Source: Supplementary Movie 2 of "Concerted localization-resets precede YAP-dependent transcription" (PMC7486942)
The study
The authors tag the cell's own YAP, a transcriptional regulator that moves between nucleus and cytoplasm, with eGFP by CRISPR in human MCF10A breast epithelial cells. They film where YAP is under different conditions and compare this with transcription of its target genes.

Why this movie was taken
It belongs to the part on cell density, in which monolayers are followed for days as they grow. The supplement lists two lines: MCF10A YAP-eGFP knock-in cells and HRas-transformed cells with the same tag. Grey should be YAP-eGFP (one channel, no colour key). The paper says YAP is excluded from nucleoli. A reviewer mentions a first and a second part, so the lines probably follow one another, untransformed first; this order is not confirmed, and the clock may restart. Multi-day imaging used an Olympus FV10i confocal. Printed clock: 0 min in the first frame, 3570 min in the last; frame interval not stated. Scale bar 20 µm.

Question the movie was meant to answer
How, if at all, does YAP's distribution between nucleus and cytoplasm relate to local cell density, and does this differ between the two lines?

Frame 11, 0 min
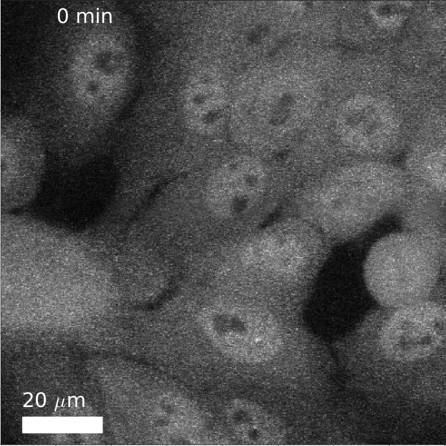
These are untransformed MCF10A breast epithelial cells, named on the opening title card, growing as a sheet, and every cell reports its own YAP through the eGFP tag. YAP shuttles continuously through nuclear pores. In the nucleus it binds TEAD factors and drives growth-related genes; Hippo kinases LATS1/2 phosphorylate it, which favours export and 14-3-3 retention in the cytoplasm. In many epithelia, crowding raises LATS activity and reduces the spreading and cytoskeletal tension that keep YAP nuclear. The movie asks whether that shift occurs as this sheet fills over days, and whether HRas transformation alters it.

At the start the sheet is nearly confluent but still has room: cells touch along most borders, yet at least two cell-free gaps remain. YAP is modestly enriched in many nuclei, recognisable by the nucleoli that exclude it, while the cytoplasm also holds plenty. Cells differ, since some nuclei stand out clearly and others barely exceed their surroundings, so YAP is partitioned between compartments rather than switched fully on or off. The round cell bordering one gap has even signal and no visible nucleoli; it is probably in mitosis, when the nuclear envelope breaks down and YAP mixes throughout, though a detaching cell could look similar.

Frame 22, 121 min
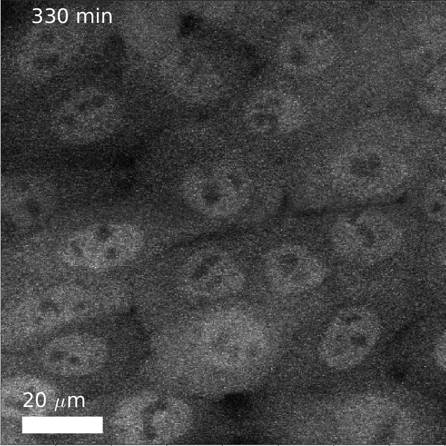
By 330 min the sheet has filled its gaps, by spreading and by division, yet YAP has not visibly left the nuclei. The round cell bordering one gap was two cells by 30 min, so it was in mitosis, and daughters and neighbours covered that gap by about 60 min. The other gap shrank more slowly, until about 120 min, and partly left the field as the sheet shifted. Another cell rounded at 150 min and two more at 180, their YAP spread evenly with no nucleoli visible, as expected once the nuclear envelope breaks down. At 210 min small, paired nuclei with concentrated YAP lay close to where the last two had been, probably their daughters, so import seems to resume soon after the envelope re-forms. The narrow gaps around the rounded cells closed again as they spread.

More nuclei now share the area, some of them probably cells that moved in. Most still hold modestly more YAP than their cytoplasm, so this degree of crowding has not forced exclusion. The drop in signal comes in the last frame alone and affects both compartments, so it is more likely focus or display scaling than bleaching or YAP loss. One large cell has a bright cytoplasm and a blurred nuclear edge, and may be preparing to divide.

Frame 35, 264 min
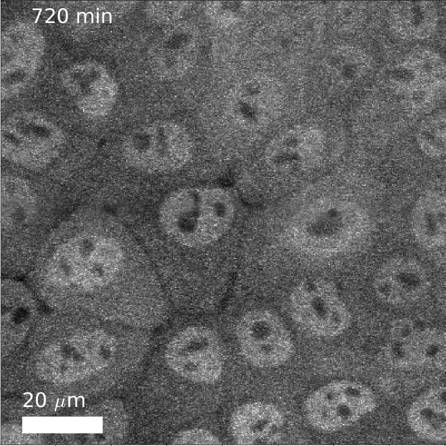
The sheet keeps packing in cells through division, and YAP still stays enriched in most nuclei. The large cell suspected of preparing for mitosis did divide: by 390 min two daughters lay side by side with YAP spread evenly and no nucleoli visible. By 450 min YAP was clearly concentrated in one daughter nucleus and only faintly in the other, and by 540 min both nuclei stood out with nucleoli. Import through the rebuilt envelope therefore restores the partition within an hour or two, without identical timing in sisters. Two more cells, with bright, even signal at 600 and 660 min, were probably in mitosis too.

More nuclei now share the field, and many stand out more sharply, although better focus may contribute. Crowding so far has not driven YAP out, and continuing division fits a sheet not yet growth-arrested. One cell keeps a bright cytoplasm around a weakly enriched nucleus throughout, showing a lasting difference between neighbours. Signal recovered by 390 min, so the earlier dimming was probably focus rather than bleaching.

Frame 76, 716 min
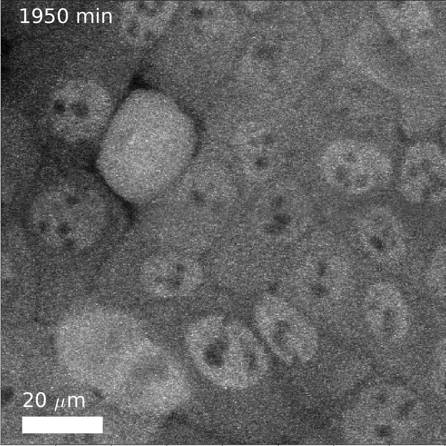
Between 720 and 1950 min YAP spreads more evenly between nucleus and cytoplasm in many cells, though the sheet is not uniformly switching it off. The typical nuclear-to-cytoplasmic ratio falls from about 1.7 to 1.3, and by 1950 min several central nuclei barely exceed their cytoplasm while their nucleoli stay visible, so focus alone is unlikely to explain it; two adjoining nuclei nearby remain clearly enriched. Crowding is not an obvious local cause: this field holds slightly fewer nuclei than at 720 min, and a dark patch, perhaps a gap or thin cells, has appeared at one edge since about 1140 min.

Division is frequent. The cell with a bright cytoplasm and weakly enriched nucleus rounds at 1230 min and is two cells by 1260; others divide at about 1320–1350, 1590–1620 and 1650–1710. Some near-even central nuclei are probably daughters of these divisions, so incomplete return of YAP after mitosis may add to the fall. One large cell kept high YAP in nucleus and cytoplasm through 1860 min, so total YAP and its partition can vary separately; it rounds at 1890 and is two bright, blurred daughters by 1920, with nuclear enrichment not yet restored. Another cell is round, with even YAP, at 1950.

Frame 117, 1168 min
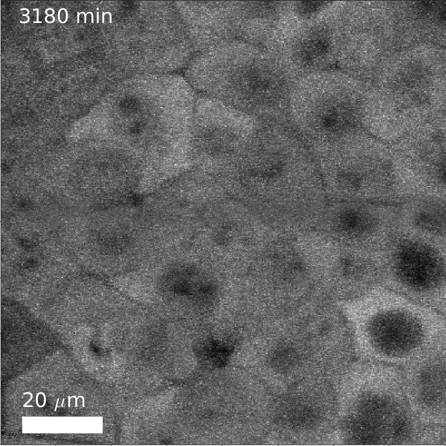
Over this interval the balance tips past even: YAP becomes lower in the nucleus than in the cytoplasm in many cells. At 2160 min enriched nuclei were still common, and two near the earlier bright pair, probably its daughters, had regained nuclear YAP. A first clearly depleted nucleus is in view by 2280 min and several by 2580. The shift can reverse: one nucleus falls to about 0.4 of its cytoplasm by 2610 min, is nearer even at 2850–2880 while a neighbour stays dark, then sinks to about a quarter by 3150 as its cytoplasm brightens. That favours redistribution over YAP loss, bleaching or focus.

In fibroblasts YAP exchanges across the nuclear envelope in 50–100 s [PMC6035388], so these hours-long changes probably reflect slower shifts in LATS activity or tension. Neighbours respond unequally: one nucleus holds high YAP until about 2760 min, then loses most of its advantage by 2910. Depletion is strongest where nuclei are small and closely packed, which fits crowding, but larger cells also lose enrichment.

Depletion does not stop division. A cell round at 2970 min is two by 3030, and two cells with nuclei at 0.4 of cytoplasmic YAP at 3090 are round with even YAP by 3120, so mitosis resets exclusion.

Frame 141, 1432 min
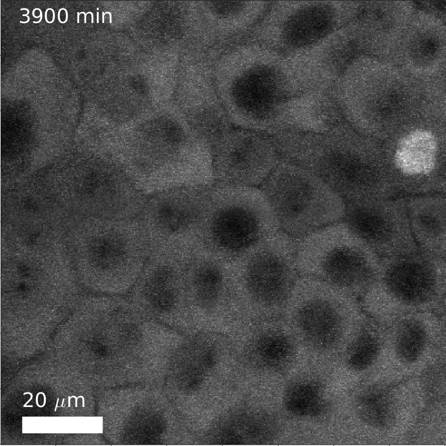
Nuclear depletion of YAP has become the common state, and it is deepest in a packed group that depleted cells have largely built by dividing. Two cells with nuclei at 0.1–0.3 of cytoplasmic YAP round up with even YAP, one by 3270 min and one by 3480, and small paired nuclei replace them by about 3390 and 3510. The second pair is again depleted, to 0.6–0.7, by 3540, so exclusion returns within about an hour of mitosis. Part of the darkening in the packed group between 3420 and 3660 min is therefore daughters rebuilding exclusion.

At 3900 min packed nuclei hold about 0.2–0.5 of their cytoplasmic level, while larger cells on the opposite side hold 0.6–0.95. That local contrast strengthens the crowding explanation, although one relatively isolated nucleus is among the most depleted. One nucleus outside the group is still slightly enriched at 3540 min, appears even at 3660 and is depleted by 3780, so non-dividing cells also cross over individually, within hours, probably as LATS-driven retention rises or tension falls.

A bright patch condenses into a compact body by 3540 min and persists to 3900. That is long for mitosis, so it is probably a dying or extruding cell. The final dimming affects both compartments as this body stands out more, so it is probably display scaling, not export.

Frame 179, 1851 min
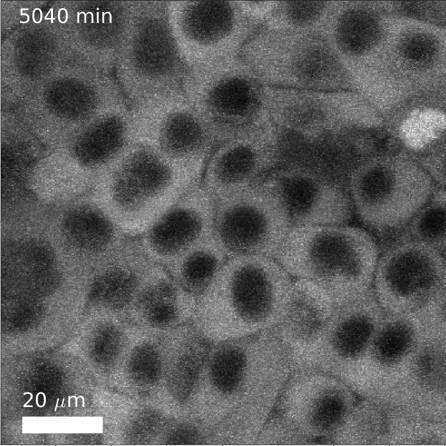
The sheet now excludes YAP from most nuclei, including on the side where larger cells held it nearly even at 3900 min. Small, close-set nuclei fill that side by 4650 min, and most are clearly depleted; the typical nuclear level falls from about 0.55 of the cytoplasmic level at 3900 to below 0.4. Crowding and depletion spreading together strengthen the density explanation, although time in culture or medium changes could also contribute.

One cell there, with a bright cytoplasm, shows the shift is gradual and then settles: its nucleus holds about 0.6 of cytoplasmic YAP at 3930 min, drops to about a third by 4650, and stays near that level to 5040. YAP is therefore probably held at a new balance outside the nucleus, not destroyed. Nucleoli are now hard to pick out in the darkest nuclei, as expected when nucleoplasmic YAP falls toward nucleolar levels. A few nuclei stay close to even, so neighbours still differ.

Division continues: a large cell with a faintly depleted nucleus rounds with even YAP at 4110 min, a cleft and two bright bodies appear at 4140, and two faint nuclei lie there by 4200. The compact bright body persists throughout, supporting a dying or extruded cell over mitosis, and a dark patch opens nearby by 5040.

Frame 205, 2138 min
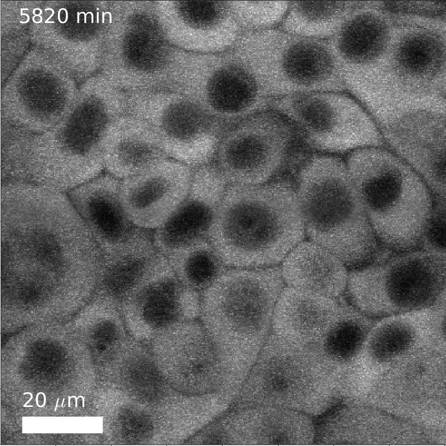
Cells still divide in this crowded sheet even though YAP is excluded from most nuclei, so low nuclear YAP does not by itself mean growth arrest. Two cells kept clearly depleted nuclei until 5610 and 5640 min. Within 30 min YAP had flooded back through each, as expected when the envelope breaks down, and two smaller cells occupied each place by 5760 and 5790, probably daughters. At 5820 their nuclei are only partly depleted or nearly even, so exclusion is probably still being rebuilt by transport and retention.

Exclusion is also partly reversible without division. In one cell the nuclear level rises from about 0.25 to 0.65 of the cytoplasmic level between 5070 and 5670 min with no clear change in nuclear size; in its neighbour it rises from about 0.2 to 0.4 as the nucleus grows by about a fifth and shows a darker nucleolus again, meaning its nucleoplasm holds more YAP. Spreading or cell-cycle growth may relax LATS control there. An adjoining small nucleus falls from about 0.2 to 0.1 over the same hours, arguing against a focus effect.

Neighbours close most of the dark patch between 5070 and 5250 min. The compact bright body is gone by 5430 min, probably cleared or moved away.

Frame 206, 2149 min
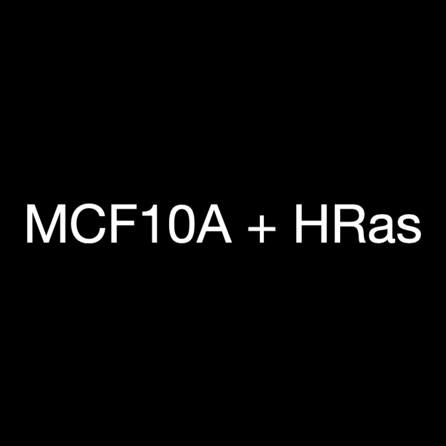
The untransformed sheet's record ends here, and a title card reading "MCF10A + HRas" introduces the transformed line, matching the opening card that named the first sequence MCF10A. No cells are visible, so this frame says nothing new about YAP. The parental sheet was last seen at 5820 min, crowded, with YAP excluded from most nuclei but some cells near even and division continuing.

HRas activates the ERK and PI3K pathways. In confluent MDCK kidney cells, mutant HRas kept YAP nuclear and dephosphorylated while disrupting the junctional actin belt, without lowering the Hippo components tested [PMC9138672]. If something similar happens here, nuclei should keep YAP at densities where parental nuclei lost it; if LATS still responds to crowding, exclusion should return. The fair comparison is at matched local crowding rather than matched time, because the transformed cells may start at a different density and grow at a different rate.

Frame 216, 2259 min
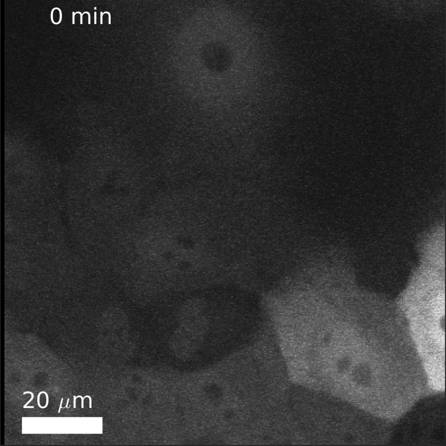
The transformed cells begin sparser and more spread than the parental sheet did, and YAP is not excluded from any nucleus that can be read clearly. The clock has restarted at 0 min, so this is a baseline, not a change from the parental cells. Few nuclei share the field, and the polygonal cell is nearly 40 µm across; the darkest region may be open substrate or very thin cells.

In that cell YAP is only slightly higher around the nucleoli than in the cytoplasm. Two dim cells nearby have nuclei visibly above their dark cytoplasm, so low total YAP does not prevent nuclear enrichment. Signal per cell varies widely, probably from differences in YAP amount and cell thickness. One blurred cell surrounds a dark round body about 8 µm wide, perhaps a large nucleolus or a vacuole.

Nuclear YAP at this low density is expected with or without HRas, so the test comes as these cells crowd.

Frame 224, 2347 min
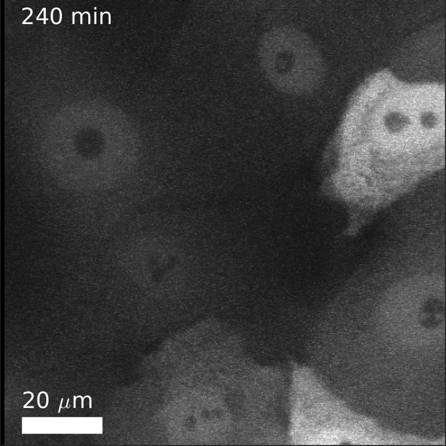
The HRas-transformed cells are moving and swapping neighbours, and YAP stays slightly to clearly higher in the nuclei that can be read. Two YAP-rich cells, touching by a thin extension at 90 min, have separated by 150, and a broad, dimmer cell lies between them; its nucleus, in view by 210, is enriched. Pointed tails on the YAP-rich cells fit active migration, although many cells also shift the same way, which could be collective movement or stage drift. A compact nucleus seen from 90 min onward stands well above its dim cytoplasm.

The polygonal cell rounds up by 120 min with even YAP and no nucleoli, then lies flat by 150, with small nucleoli clear by 210. That suggests mitosis, but only one possible daughter is visible, so transient contraction remains possible. The earlier dim pair of nuclei gained visible nucleoli by 30 min, so they may have been recent daughters.

Density remains low, so crowding is still untested.

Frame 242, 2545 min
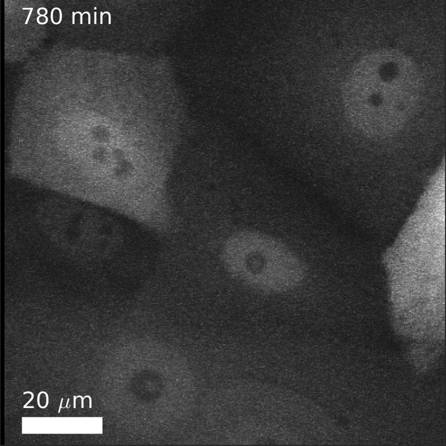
The HRas-transformed cells keep migrating and rearranging, and every nucleus that can be read still holds at least as much YAP as its cytoplasm. Much of the displacement is shared, so collective movement or stage drift contributes, but cells also move relative to one another: the two low-YAP neighbours draw together by 420 min and are apart again by 690. A moderately bright cell enters by 330 min as a wedge and is broad, about 40 µm across, by 780; its nucleus, hard to separate from cytoplasm at 420, is then clearly enriched. Spreading may favour nuclear YAP there, though focus could sharpen it.

The compact nucleus elongates from 600 min yet stays enriched, so changing shape does not disturb the partition. Meanwhile the YAP-rich cell keeps only a slight nuclear excess.

The large dark body noted earlier persists at the centre of a YAP-enriched halo, making a nucleolus more likely than a vacuole. No division is evident and density remains low, leaving the crowding test open.

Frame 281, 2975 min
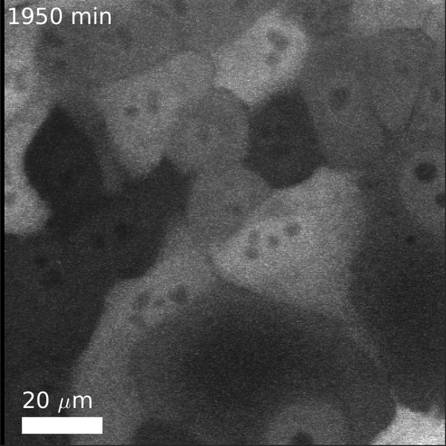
The HRas-transformed cells become locally crowded by 1950 min, partly by dividing, and their YAP partition hardly changes as they do. The moderately bright cell that had spread to about 40 µm and an adjoining cell both lose their nucleoli at 1200 min, split at 1230 and form four neighbours with nucleoli by 1290. A dimmer cell rounds at 1890 and is two by 1920. Migration and shared drift also bring cells into view.

The first lineage lets crowding be tested in known cells. The spread mother held about 1.1–1.2 times as much YAP in the nucleus as in the cytoplasm, and one daughter, tracked as neighbours close in, stays at about 1.1–1.25 to 1950 min; its sister is near even at first. Near-even packed nuclei are therefore not clear evidence that crowding drove YAP out, because the partition was weak beforehand.

The large, low-YAP spread cell differs: its nucleus rounds up by 1560 min yet stays enriched, about 1.4–1.5 for most of this time, even with YAP-richer neighbours pressed against it. Spreading and tension may favour nuclear YAP there, though a thin cytoplasm could exaggerate the contrast. Total YAP still varies widely, and one YAP-rich cell had a clearly enriched nucleus at 1170 min, so high abundance does not prevent accumulation.

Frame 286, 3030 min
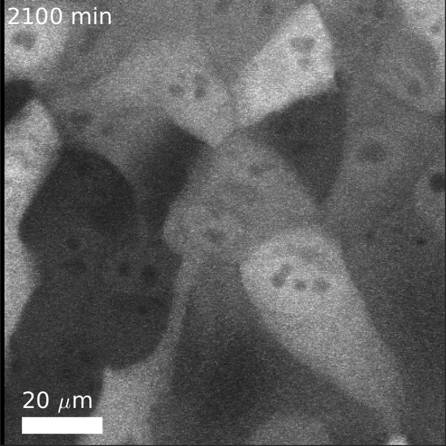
The HRas-transformed cells stay mobile while packed together: they remodel their shapes and contacts within 150 min, yet none of the readable nuclei becomes clearly YAP-depleted. The YAP-rich cell with several nucleoli goes from a broad polygon to a teardrop with a long tail between 1980 and 2040 min. Another cell moves mostly out of view, and a thin strand along its path by 2100 is probably its trailing process. A low-YAP cell is squeezed from a polygon into a wedge as its neighbours converge. Such rapid movement probably needs active actomyosin and flexible junctions, which HRas signalling may promote.

YAP partition changes little despite these deformations. The teardrop cell's nucleus remains even to slightly enriched, the large spread cell's nucleus stays above its dark cytoplasm, and a low-YAP nucleus is faintly enriched at 2040 min. Shape change over a couple of hours is therefore not enough to drive YAP out here. Local packing keeps changing, so sustained crowding is still untested. No division is evident.

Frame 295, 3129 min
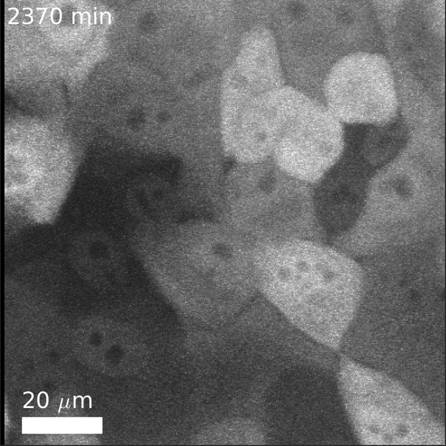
The HRas-transformed cells keep crowding themselves by division: the dividing line adds close-set cells while YAP stays near even or slightly nuclear. The wedge-shaped low-YAP cell is two round dark cells by 2160 min. The YAP-rich teardrop cell and a moderately bright neighbour both round up at 2220 min and are two cells each by 2250; followed back, both were born in the paired divisions at 1230, so they completed a cycle in about 16.5 hours despite neighbours closing in. Another YAP-rich cell is round at 2340 and two bright bodies by 2370.

Daughters inherit roughly their mother's YAP level, whether high or low, which helps explain lasting differences between neighbours. One new pair has slightly dimmer centres at 2250 min, perhaps where compact chromatin excludes YAP, then looks nearly even. The teardrop cell's daughters already show faint nucleoli at 2250 and clearer ones by 2310, so their nuclei are rebuilt quickly, but little enrichment follows; by 2370 they have moved apart, joined only at pointed tips.

Nuclei of the low-YAP spread cells remain above their dark cytoplasm. Newborn cells are too recent to test crowding, since even YAP is expected just after mitosis.

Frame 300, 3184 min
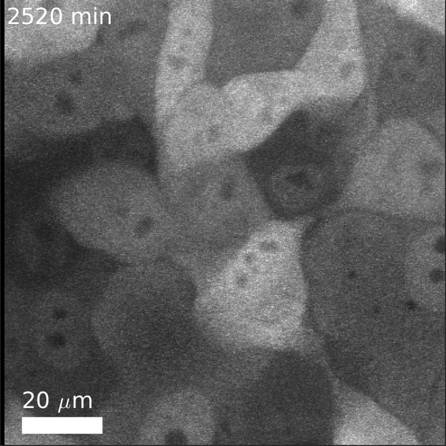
The HRas-transformed cells stay packed yet fluid, and none of their readable nuclei clearly excludes YAP. The YAP-rich newborn cells flatten and stretch within about two hours. Nucleoli are visible in one round daughter by 2430 min, and by 2520 it is drawn out between its neighbours. Its nuclear YAP remains near even, so nuclear rebuilding again brings neither strong enrichment nor exclusion. The teardrop cell's daughters lose their tip-to-tip contact by about 2490, as one contracts into a compact shape.

The most telling cell is a low-YAP one wedged among brighter neighbours: by 2520 its nucleus stands above a narrow dark cytoplasm, so close packing alone has not overcome nuclear retention there. Several other low-YAP nuclei also remain enriched. A moderately bright cell meanwhile advances over, or displaces, the large spread cell, suggesting weak contact inhibition of movement.

One cell has a dim centre from 2430, but without nucleoli or a sharp nuclear edge; it could be a depleted nucleus or merely a thin or overlapped region.

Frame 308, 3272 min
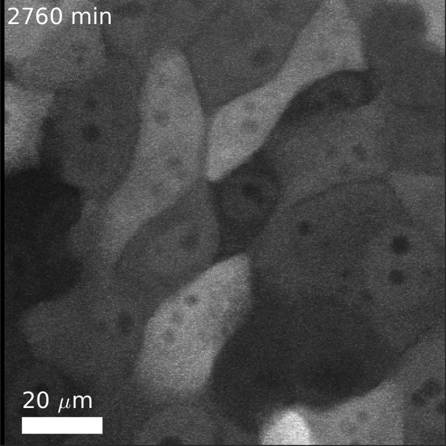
The HRas-transformed cells keep remodelling inside a close-packed sheet, and still no readable nucleus clearly excludes YAP. The compact YAP-rich cell becomes triangular by 2550 min, broadens by 2670 and elongates by 2730, while its nucleus stays close to even. The moderately bright cell beside it is compressed into a teardrop, yet its nucleus becomes faintly distinguishable above the cytoplasm from 2670. The wedged low-YAP nucleus looks nearly even around 2640–2670, then stands out again by 2760, so that dip may be focus. Nuclear retention therefore tolerates squeezing here, possibly because weak LATS restraint or actomyosin tension persists under HRas, though density is not matched to the parental sheet.

Division continues: a moderately bright cell that rounds up with even YAP at 2550 is two cells by 2580, and by 2610 the nucleus of one daughter, with its nucleoli back, stands slightly above its cytoplasm. Import therefore resumes within about an hour, as it did in parental cells. The dim-centred cell never shows nucleoli, favouring thinness or overlap over depletion. A compact, very bright body at 2760 could be mitotic or dying. The late dimming begins as this body enters the field and lowers cells and background together, so it is probably display scaling, not export.

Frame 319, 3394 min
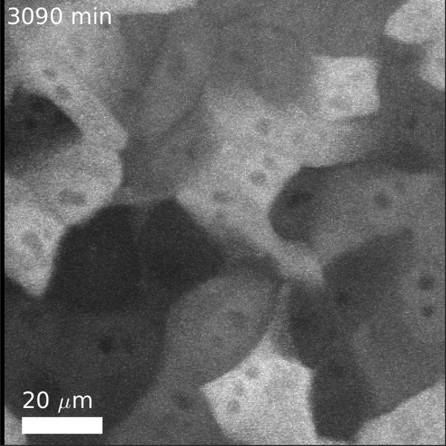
The HRas-transformed cells squeeze past one another while staying packed, and YAP still remains even or slightly nuclear wherever a nucleus is clear. Two moderately YAP-rich cells meet by 2820 min and lie so tightly together by 2880 that their border fades; close contact leaves their nuclei near even. The large spread cell keeps a mildly enriched nucleus. The YAP-rich cell below the teardrop-shaped one pulls out a thin process from 2820, still present at 3090, suggesting a persistent attachment during migration.

A very dim cell at the dark patch's edge shows an enriched nucleus at 2880–2910 min, so at least part of such dark areas is low-YAP cell, not bare substrate. Its nucleus is hard to read later.

Division continues at both extremes of YAP abundance. A large low-YAP cell rounds up at 2790 min and is two dark cells by 2820, and a YAP-rich cell that rounds by 2940–2970 has become two bodies by about 3000. Low total YAP therefore does not keep these cells out of mitosis. The compact bright body seen at 2760 widens into a wedge-shaped cell by 2820–2880, making death unlikely. The later brightening affects cells and background alike after this very bright cell has left, so it does not indicate import.

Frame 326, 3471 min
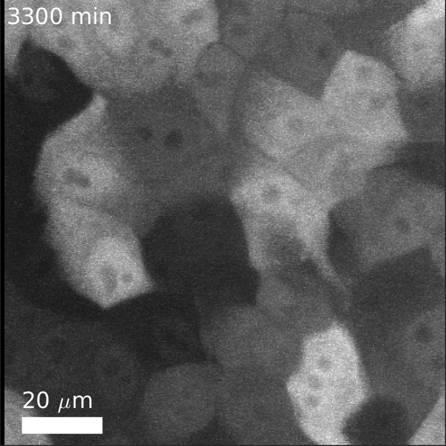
The crowded HRas-transformed sheet keeps adding cells by division, and nuclear YAP strengthens in at least one packed cell. A moderately bright cell with visible nucleoli at 3090 min is round with even YAP by 3120, and two rounded daughters replace it by 3150. The neighbour below follows, round at 3210 and two bodies by 3270. The first daughters flatten by 3210–3240, but their nuclei remain hard to distinguish, so they cannot yet show whether YAP is retained.

The dividing cell also deforms its surroundings: one daughter indents the YAP-rich neighbour, which loses its thin process and narrows, while its nuclear YAP stays near even. That process was therefore not a lasting attachment.

In the joined YAP-rich pair, the lower nucleus stands clearly above its cytoplasm by 3240 min and remains so at 3300, despite contact with its partner. Persistent tension or weak LATS restraint may favour this. A dim patch in another YAP-rich cell has no clear nuclear edge, so overlap is likelier than depletion.

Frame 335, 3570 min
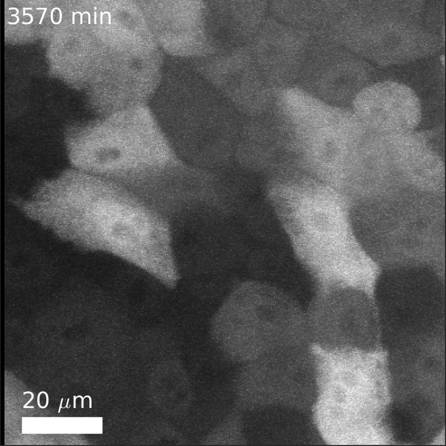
The HRas-transformed record ends with cells still dividing and remodelling in a packed sheet, and no readable nucleus clearly excludes YAP. A YAP-rich cell loses its visible nucleoli and rounds from 3390 min, with even YAP at 3450, and two round daughters replace it by 3510. The earlier daughters now become informative: nucleoli reappear in the two moderately bright cells, and YAP is near even in both although one is wedged between YAP-rich neighbours. The dim patch in the upper of those neighbours fades by 3450, supporting overlap over depletion.

In the joined pair, the lower cell stretches into a spindle and its nuclear excess weakens but persists, so shape or tension may tune partition without driving exclusion.

Readable nuclei here hold about 0.9–1.4 times their cytoplasmic YAP. Roughly 25–30 nuclei share the field, about as many as in the parental sheet at 2670 min, when roughly a quarter of measured nuclei were clearly depleted, but well below the forty or so at 3900, when depletion was general. HRas probably weakens the density response, perhaps through altered junctional tension or less LATS restraint. The full parental density was never reached here, however, and this record stops over 2,000 min sooner.

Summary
YAP shuttles through nuclear pores, and its distribution reflects the balance of import, export and retention. Crowding is known to activate LATS kinases and lower tension, which favours cytoplasmic YAP. In the first sequence, titled MCF10A, YAP is modestly nuclear at 0 min and stays so as the gaps close. The typical nuclear-to-cytoplasmic ratio falls from about 1.7 at 720 min to 1.3 at 1950 and 0.8 at 2670; clearly depleted nuclei are in view from about 2280. By 3900 the ratio is about 0.55, lowest in a packed group of small nuclei built largely by division, and by 4650 about 0.4 across the field. Cells cross over individually, and some partly reverse.

The HRas-transformed cells start sparse, with YAP even or slightly nuclear. They migrate, divide repeatedly from about 1200 and are locally packed by 1950, yet no readable nucleus clearly excludes YAP by 3570. In both lines YAP spreads evenly through rounded, mitotic cells and is repartitioned afterwards, within about an hour in the clearest cases.

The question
Partly answered. In parental cells, YAP moves from slightly nuclear to clearly excluded as nuclei become smaller and closer, and at 3900 packed nuclei held 0.2–0.5 of their cytoplasmic level against 0.6–0.95 on the less crowded side. Crowding and time in culture rise together, however. The number of nuclei in view changed little between 720 and 2670 min while the ratio halved, and some large or isolated nuclei were also depleted, so density is probably not the only influence.

HRas cells show a weaker response. A tracked lineage stayed at about 1.0–1.25 from spread to packed, and nuclei at 3570 held about 0.9–1.4. With similar numbers of nuclei in view, the parental sheet at 2670 already had clear depletion in roughly a quarter of measured nuclei. The HRas field never reached the density at which parental exclusion became general, each line has one field, and the HRas record is shorter.

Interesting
1. Parental cells with YAP-depleted nuclei divide repeatedly (for example at 3090–3120, 3270, 3480 and 5640–5790 min). Mitosis mixes YAP, and daughters can rebuild exclusion within about an hour. Exclusion may not block a cell already committed to division, or mitosis may briefly restore nuclear YAP to the daughters. The divisions are clear, the meaning is not. Test: combine YAP-eGFP with a FUCCI reporter and target-transcript imaging.

2. HRas cells differ greatly in total YAP, yet very dim cells can have enriched nuclei while bright ones are near even. Both dim and bright cells divide, and newborn cells resemble their mothers, suggesting heritable abundance controlled separately from partition. The variation is clear, but thickness contributes. Test: track lineages with a volume marker and compare several clones, since tag copy number could differ.

3. Exclusion is not a one-way switch. One parental nucleus fell to 0.4 of its cytoplasmic level by 2610 min, was nearer even at 2850 and fell to a quarter by 3150, while a neighbour stayed dark; others partly refilled after 5070. HRas cells, by contrast, migrate, squeeze and deform with little change in partition. The reversals are fairly clear, the cause is speculative. In confluent MDCK cells HRas kept YAP nuclear while disrupting the junctional actin belt [PMC9138672]. Test: inhibit myosin, MEK or PI3K at matched density and measure phospho-YAP.

